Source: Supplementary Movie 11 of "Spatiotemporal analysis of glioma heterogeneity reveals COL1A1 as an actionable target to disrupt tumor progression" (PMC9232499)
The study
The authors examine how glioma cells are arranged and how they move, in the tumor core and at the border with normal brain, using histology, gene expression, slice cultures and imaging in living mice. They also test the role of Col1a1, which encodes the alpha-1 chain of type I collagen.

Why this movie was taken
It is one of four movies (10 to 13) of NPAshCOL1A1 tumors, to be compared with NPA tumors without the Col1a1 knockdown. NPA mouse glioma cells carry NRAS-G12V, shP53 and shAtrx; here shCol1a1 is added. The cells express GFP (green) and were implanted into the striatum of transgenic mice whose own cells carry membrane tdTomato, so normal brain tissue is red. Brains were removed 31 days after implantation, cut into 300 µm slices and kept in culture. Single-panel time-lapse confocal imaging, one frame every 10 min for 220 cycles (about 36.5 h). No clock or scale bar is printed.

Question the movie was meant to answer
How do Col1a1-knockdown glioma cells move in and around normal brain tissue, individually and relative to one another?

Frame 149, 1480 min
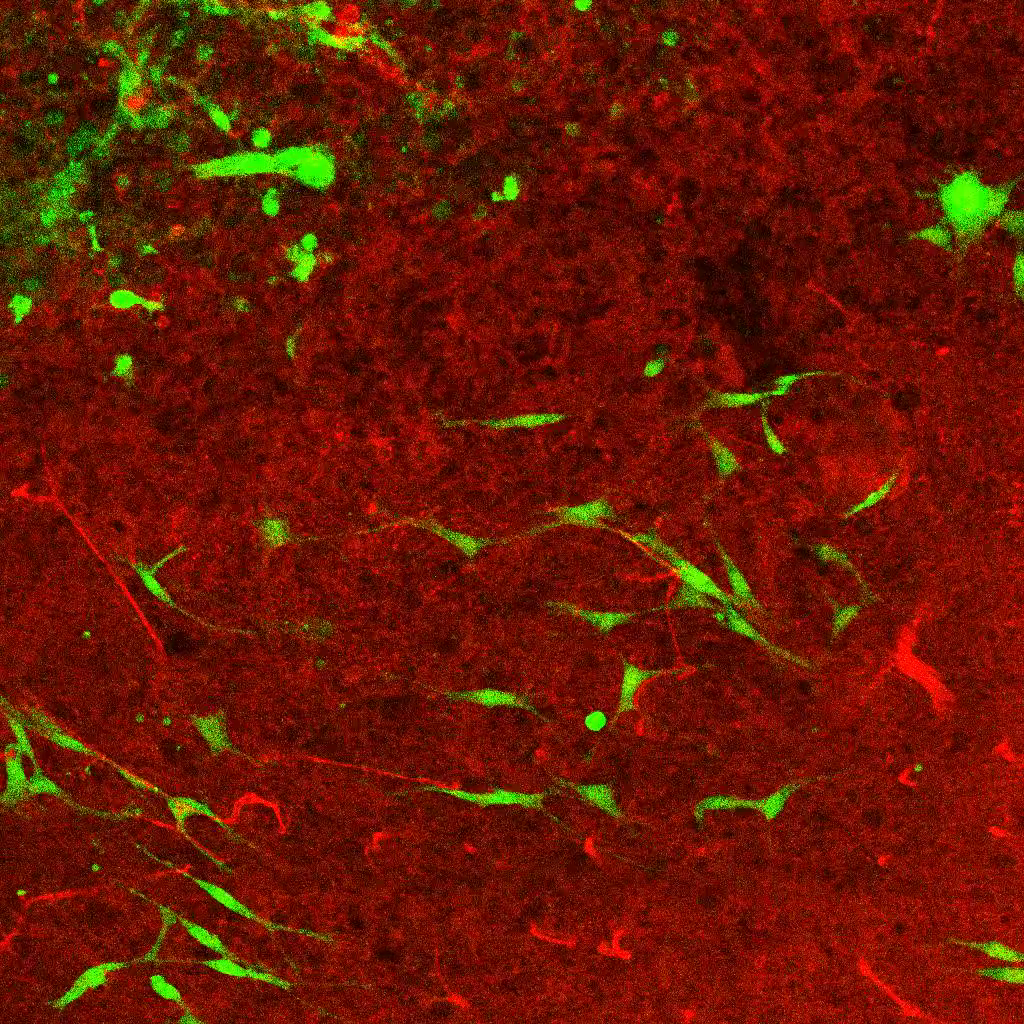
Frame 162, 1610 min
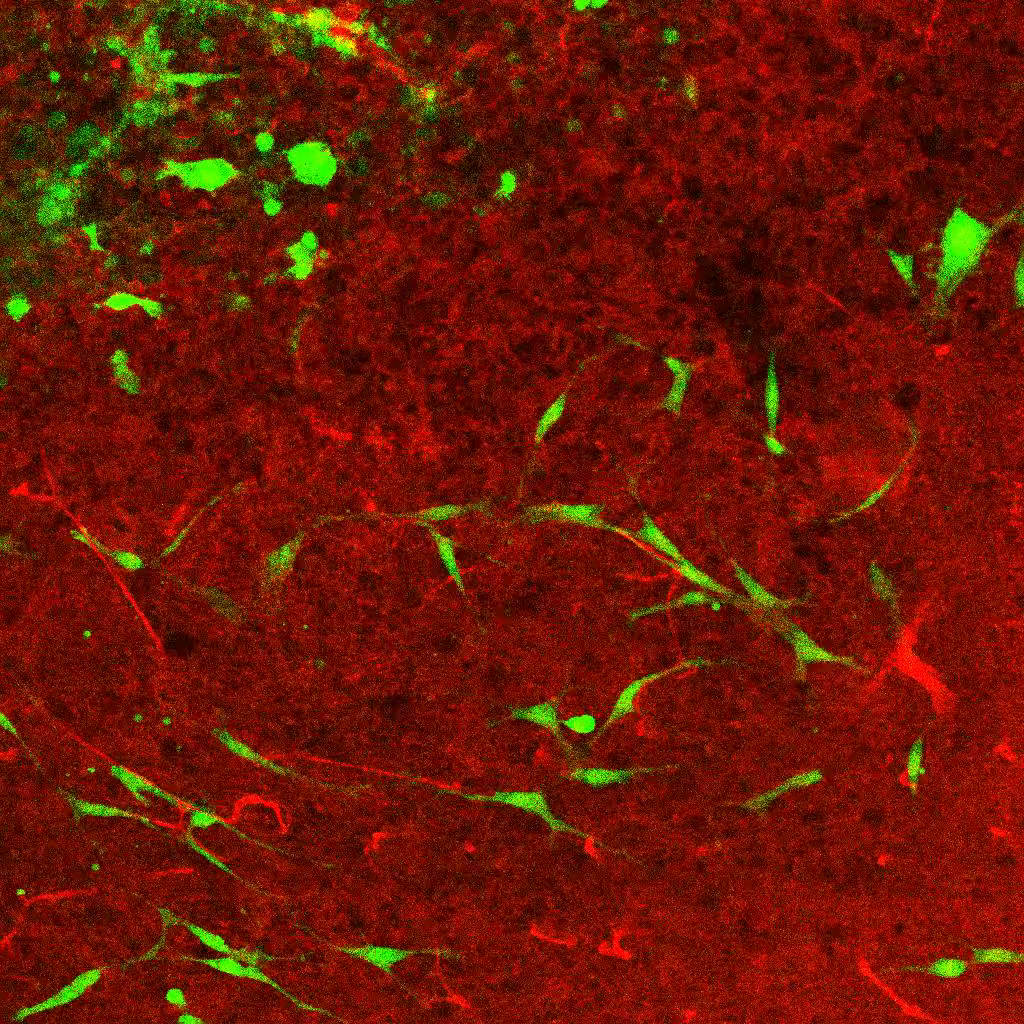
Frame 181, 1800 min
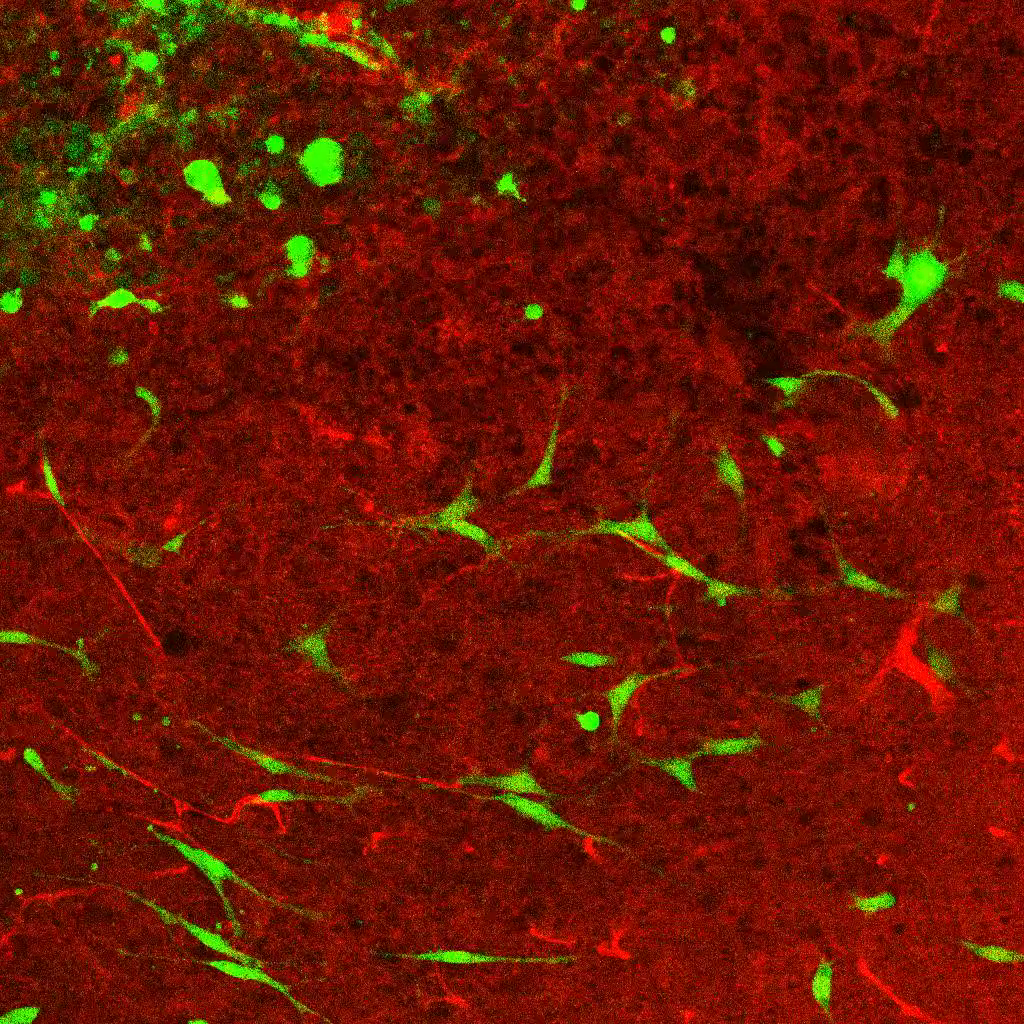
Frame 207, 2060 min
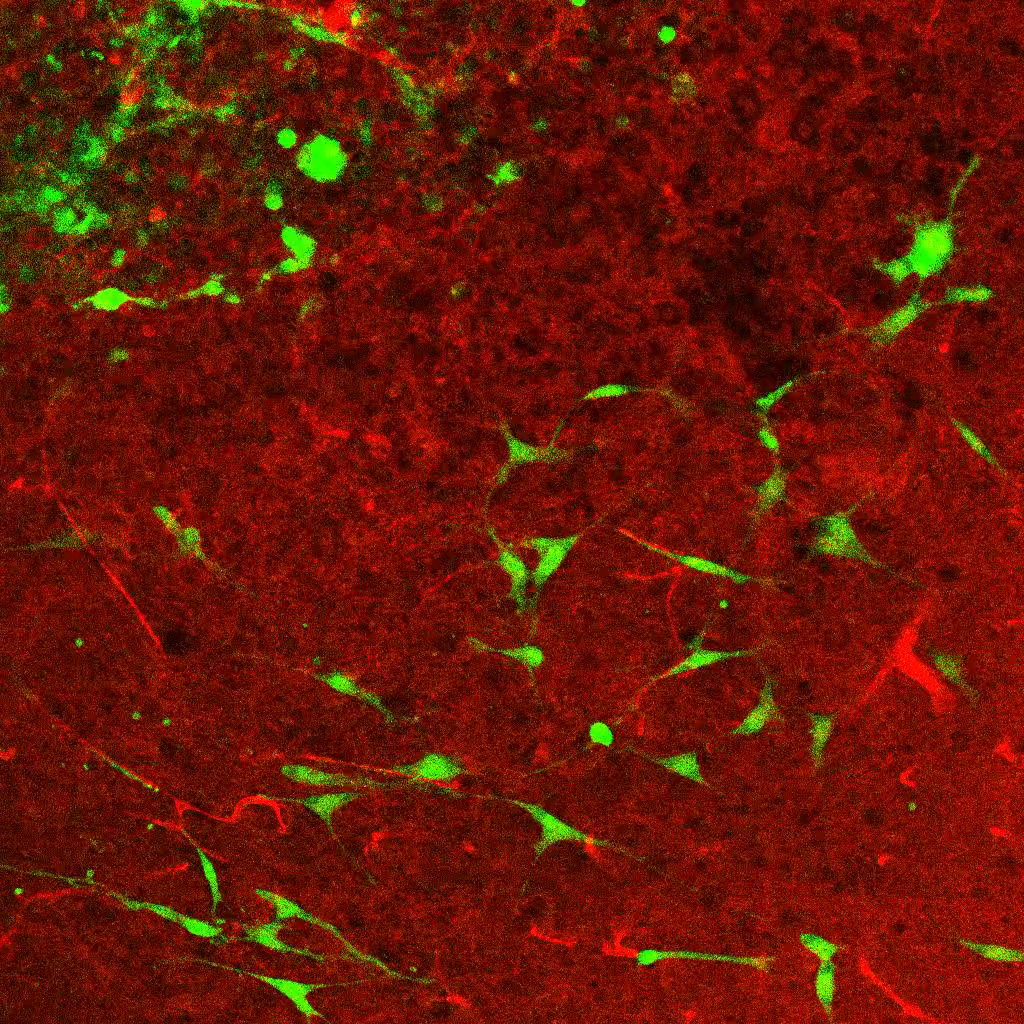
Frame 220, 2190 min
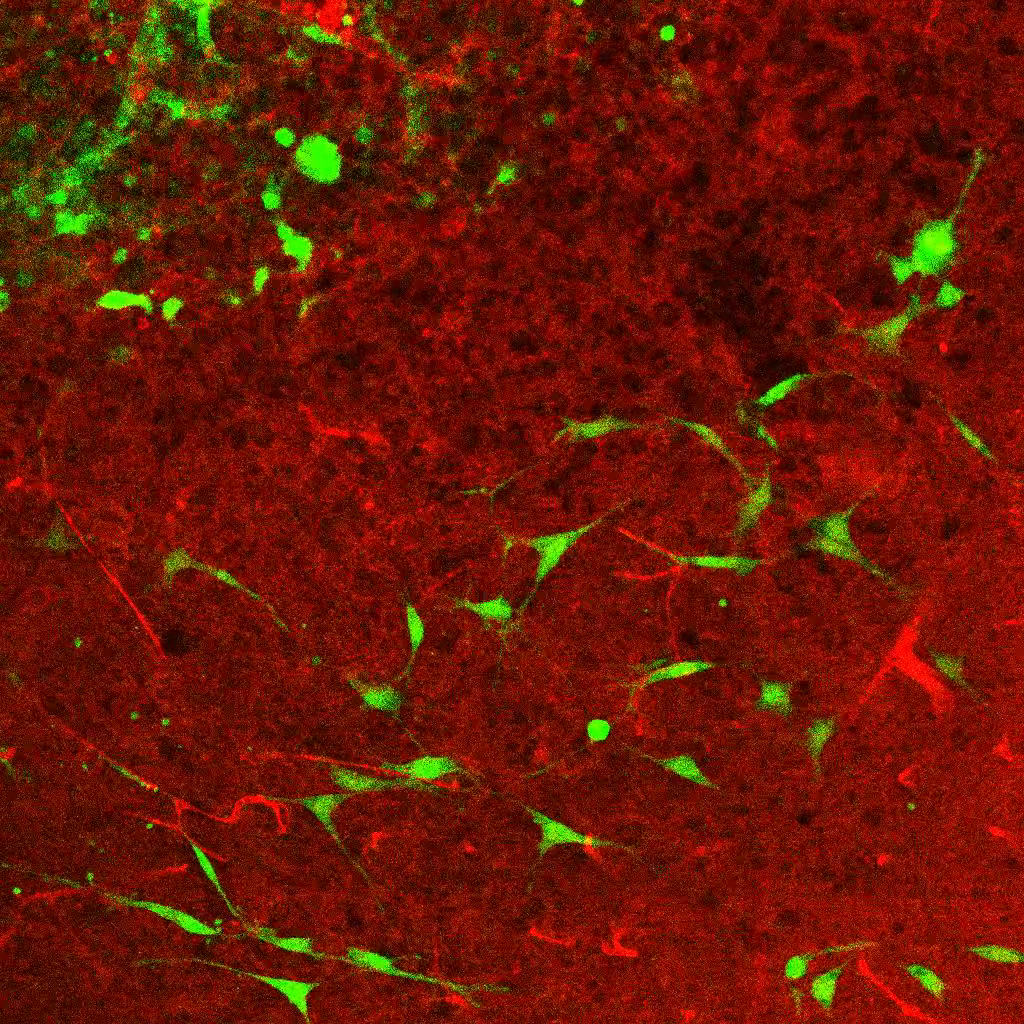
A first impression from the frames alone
A cell silent for a day brightens, becomes two-lobed and separates into a static round body and a departing invader. Seen: a faint round cell barely changes until about 1430 min. It brightens by 1480 min, is two-lobed at 1560 to 1620 min, and by 1750 min has become a small round body plus a spindle. The spindle curves away into brain through about 2060 min, while the round body stays put to the end. The earlier notes do not report it. It could be a division with unequal fates, one cell shedding a large piece, or two overlapping cells parting. If it is a division, one daughter stays and one invades, which differs from the belt divisions, where both products crawl.

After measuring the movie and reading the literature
Invader leaving a resting cell: overlap more likely
One round tumor cell that seems to wake and release an invader is more likely a resting body that a second, crawling cell overlapped for about four hours, but that cell's arrival was never seen and one cell leaving a remnant is not excluded.

The first reader saw a resting round cell brighten, become two-lobed and separate into a static body and a departing spindle. That sequence is real, in this one event. The body is a separate visible cell from frame 1, a tongue emerges near frame 147, and the parts come apart at 173-174. Brightening starts near frame 110, earlier than stated.

Did one cell become two? The decisive tests, a nuclear label and depth, do not exist for this movie. The one in-plane test, seeing a second cell arrive, failed: 0 of 2 look-alike events here show an approach. What follows is therefore inference.

Division is unlikely. Three of three divisions viewed in this movie round up fully and split within a frame interval; the two measured reach 750-1,000 pixels. Here the body is about 480 pixels and the second part extends, retracts and extends over 260 min. Total light is weaker evidence: one division held 112-116k to cleavage, the other varied 153-222k.

The light looks like a sum of two objects. It climbs from about 26k to 94k, then parts into about 29k and 58k. A fixed disc reads 26-27k before, 41k during, 27k after, with the centre within about 2 pixels. A second body in this movie reads 18-20k, 45k, 20k as a process-bearing cell crawls off. In other knockdown movies, 3 of 8 sites viewed show a crawler arrive visibly and the body persist; those sites were selected for return to baseline, and Movies 10 and 13 appear to share part of their field. Imaging used a single plane, so a crawler can come from depth.

Several measurements go against this. The residue is smaller, the red hole at the site disappears, the earlier baseline wanders 24-37k, and static bodies cover only 2.5% of the zone, making two chance overlaps surprising. A body in Movie 10 brightens, a spindle leaves beside it, and it stays bright.

I put overlap by a second cell at 0.62, one cell leaving a remnant at 0.25 and unequal division at 0.07. The cause is not shown.

The paper does not report the event in the passages read; Fig. S32, which shows this movie as Movie #12, plots only population tracking. The nearest paper opened, PMC6503361, describes true divisions with both daughters migrating. Nothing new is established; the event mainly warns about overlap in single-plane movies.

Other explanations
1. One cell wakes, crawls out and leaves a large remnant: about 0.25. For: 0 of 2 approaches seen, smaller residue, lost red hole, fading remnant, low chance coverage, the Movie 10 body. Against: residue matches the original's light and position within the noise; in-plane light is not conserved unless most of the cell began out of plane. Untested: nucleus, depth.
2. Division with unequal fates: about 0.07. For: two objects from one outline. Against: no mitotic-size rounding, 260 min of extending and retracting, unlike 3 of 3 divisions viewed. Light conservation is weak evidence: mitosis B held 112-116k to frame 22, but mitosis A varied 153-222k.
3. Focus drift or display change alone: about 0.03. Against: the spindle moves away, neighbours steady, no step in red. Slow z drift may contribute.
4. One cell wrapped by or engulfed in another: about 0.03. Not testable in one plane.

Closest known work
PMC6503361 (opened) is nearest: glioma stem cells in brain slices stop, divide, and both daughters migrate in opposite directions. Same: slice time-lapse of invading glioma. Differs: true divisions with both daughters moving; matches the belt divisions here, not this event.
PMC6375955 (opened): static and motile glioma cells coexist (23% motile in the core). Differs: no splitting or contact event in the passages read.
PMC4783030 (search summary only): asymmetric GFAP inheritance in dividing glioma cells; molecular, not stay-or-invade.
Left as new: nothing shown; only the untested remnant reading.

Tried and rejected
- Mitosis: does not match 3 of 3 divisions viewed, 2 measured.
- Whole-field focus or brightness change: rejected.
- Automated transient search: selects for return to baseline and misses both main-movie cases; not used as a rate.
- Movie 10 body at (240,911): first set aside as no repeat; on re-reading, a spindle is seen leaving it at frames 160-165 while it stays bright, so it is now listed as evidence against.
- Movie 10 site (198,989): neighbours seen approaching, plain contact.
- No calls were left for new tests at this check; the changes come from re-reading existing results.

